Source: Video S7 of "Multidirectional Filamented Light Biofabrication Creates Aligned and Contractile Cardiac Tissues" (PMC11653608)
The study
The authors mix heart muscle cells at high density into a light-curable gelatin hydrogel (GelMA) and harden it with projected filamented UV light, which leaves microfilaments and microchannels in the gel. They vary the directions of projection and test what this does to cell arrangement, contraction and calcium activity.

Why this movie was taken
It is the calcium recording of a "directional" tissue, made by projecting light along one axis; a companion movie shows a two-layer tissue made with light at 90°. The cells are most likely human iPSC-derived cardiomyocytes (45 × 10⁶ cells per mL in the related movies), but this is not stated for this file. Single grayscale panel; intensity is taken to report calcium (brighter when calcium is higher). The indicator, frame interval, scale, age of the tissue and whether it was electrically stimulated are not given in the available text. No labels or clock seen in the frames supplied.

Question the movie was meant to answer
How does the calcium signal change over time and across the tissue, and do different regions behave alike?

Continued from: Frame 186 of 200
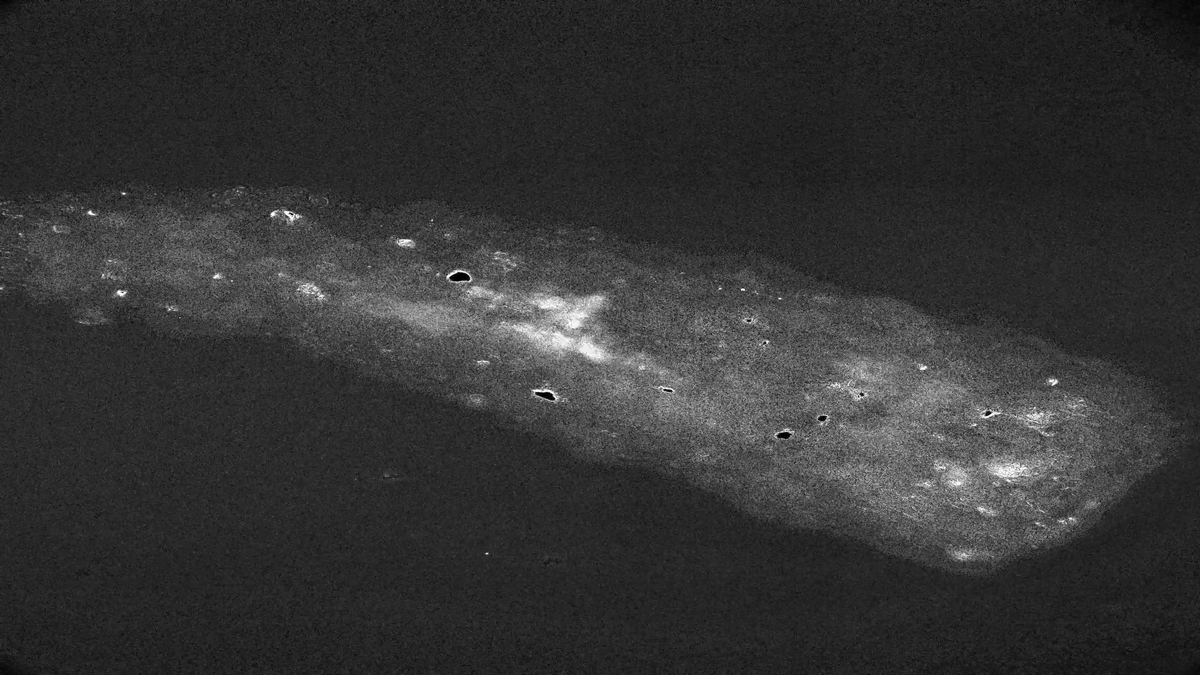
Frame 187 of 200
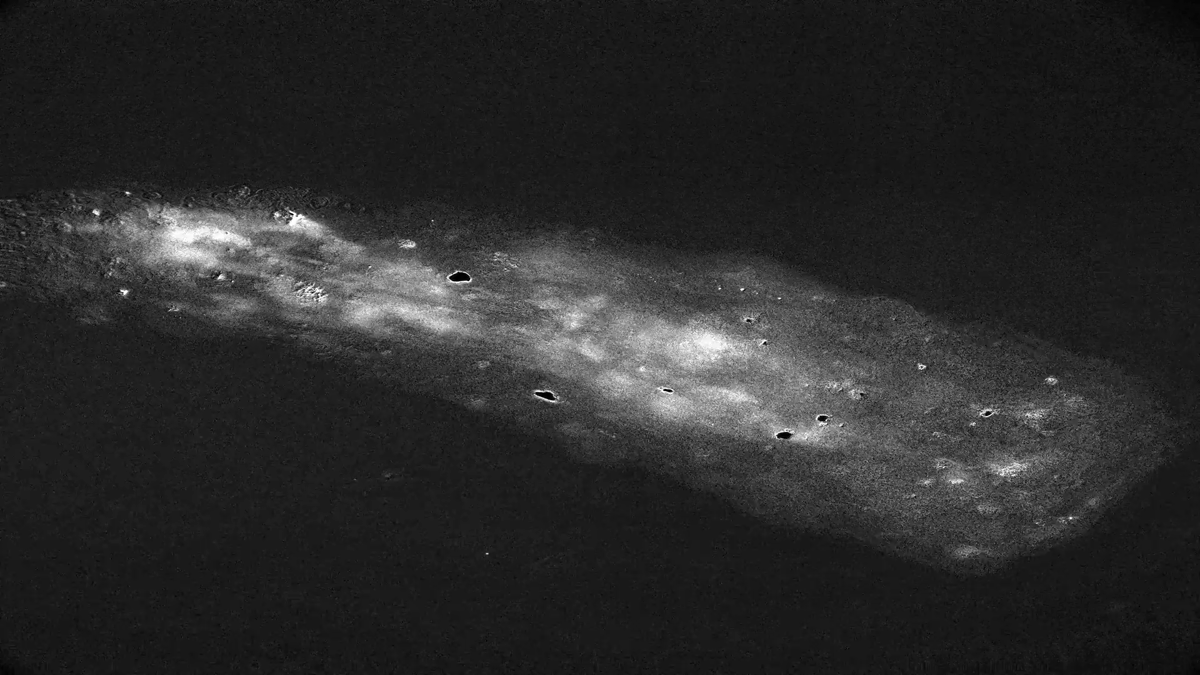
Excitation sweeps through the core in a single frame, outward from the mid-strip site that led at 186. Cells now carry raised calcium in both directions from it: through the narrow end, which was low a frame ago, and past the small central void to the two small voids near the broad end. This order supports a real starting or breakthrough site with fast gap-junction spread along the axis. Because newly lit cells outshine those leaders, brightness alone would misplace the origin. The leaders look dimmer, but the background darkens too, so display rescaling prevents reading this as early calcium removal.

The raised cells form uneven axial bands, fitting better coupling along filaments than across them, though cell density or depth could also produce this. The late marginal group and broad end have not joined. Compact spots in the narrow end shift slightly toward mid-strip and relief-like texture sharpens, probably marking the start of contraction.

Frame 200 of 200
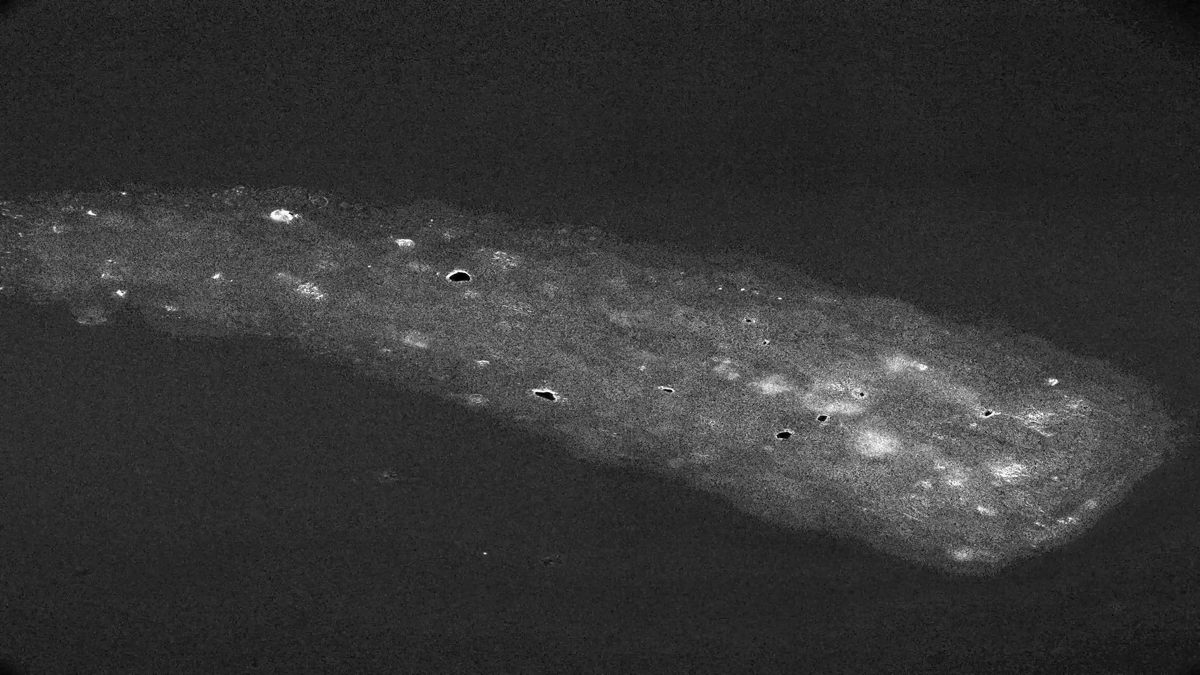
The strip finishes its twelfth recorded beat, and its late groups end the recording in a different order from the one they began with. The marginal group and its parallel band light at frame 188, the patch near the broad tip at 190, and the narrow end empties by 191. An axial streak among the voids gains calcium at 190-191, about 4 frames after the core, whereas it once fired just before it. Cells around the two small voids and around a large mid-strip void light together at 194, and the strip is nearly uniform at 196.

The opposite-margin stretch fires at 197, about 15 frames after its last firing. At 198 the mid-strip chain and the broad-end band light together, 12 frames after the core, and the patches among the broad-end voids follow at 199, 13 frames after. Those patches led the chain at first, so they cannot be its fixed driver. Slowing conduction could delay the patches and chain, but it could not advance the tip patch or make the opposite-margin stretch beat faster than the core. Weakly coupled, self-beating groups explain both.

Over the recording, then, a regular core coexists with regions that keep different rhythms: they do not behave alike.

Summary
The strip works as a rhythmic, well-coupled core beside cell groups that keep their own time. Core cells repeatedly raise calcium together, presumably by action-potential-triggered release from the sarcoplasmic reticulum spread through gap junctions, then lower it, probably by SERCA and sodium-calcium exchange (hiPSC-cardiomyocytes have L-type entry, ryanodine-sensitive stores and working SERCA; PMC3069979). Frame 1 shows a transient in progress; eleven core upstrokes follow, from frame 18 to 186, averaging 16.8 frames apart; real rate and conduction speed are unknown. Cells mid-strip led when onset was caught (68, 186), and the tissue shifted with each core beat, as contracting muscle should.

One margin followed the core by 1-2 frames, and the broad-end band by 11-13 throughout. Other groups did not hold their place. A stretch along the opposite margin of the broad end fired every 14.6 frames, faster than the core. A tip patch repeated about every 16 frames, while patches among the broad-end voids took nearly 18, slipping from 4 to 13 frames behind the core. The mid-strip chain slipped from 7-8 frames behind to 10-12.

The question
The movie answers this clearly for pattern and partly for mechanism. Calcium in the core rises and falls at a steady rhythm. Regions do not behave alike, and the difference is in rate, not only delay: the opposite-margin stretch fired 14 times (7 to 197) while the core fired 12, passing through every phase of the core's cycle without disturbing either rhythm. Two steady rates in one strip mean that one shared trigger, natural or external, cannot be driving all of it. Some groups drift later and others earlier, so slowing conduction alone cannot explain them; weakly coupled local pacemakers can. In modelling, weaker gap-junction coupling lets cell-to-cell differences show (PMC12259345), and cardiomyocyte clusters brought into contact adopt a common interval (PMC8178324). In the two-layer companion recording, nearly all of the measurable active area shared one rhythm, so separate rhythms are not inevitable in these tissues. Whether alignment matters is untested without an undirected control; depth, stimulation and frame interval are unknown.

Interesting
1. The opposite-margin stretch is well coupled inside (it lights along its axis within about a frame) yet ignores a core lying beside it. A gap in gap junctions, a cell-poor channel or non-conducting gel between them could isolate it. Confidence: high for the separate rate, moderate for a local pacemaker. Test with connexin 43 staining across the boundary, fast voltage mapping, and pacing one side to see whether the other follows.

2. Several groups drift but slow their drift: the chain settled 10-12 frames behind the core after its early slip. Weak coupling may be pulling near-matched rhythms into step, while the faster stretch stays free. Confidence: high for the shifts, low for cause. Test with longer recordings and gap-junction modulators.

3. The narrow end loses half its calcium rise in about two frames, against three to four in mid-core. Its cells may have stronger SERCA activity or shorter action potentials, or there may be less tissue in depth. Confidence: high for the order, low for cause. Test with ratiometric calcium imaging, voltage recording and regional SERCA staining.

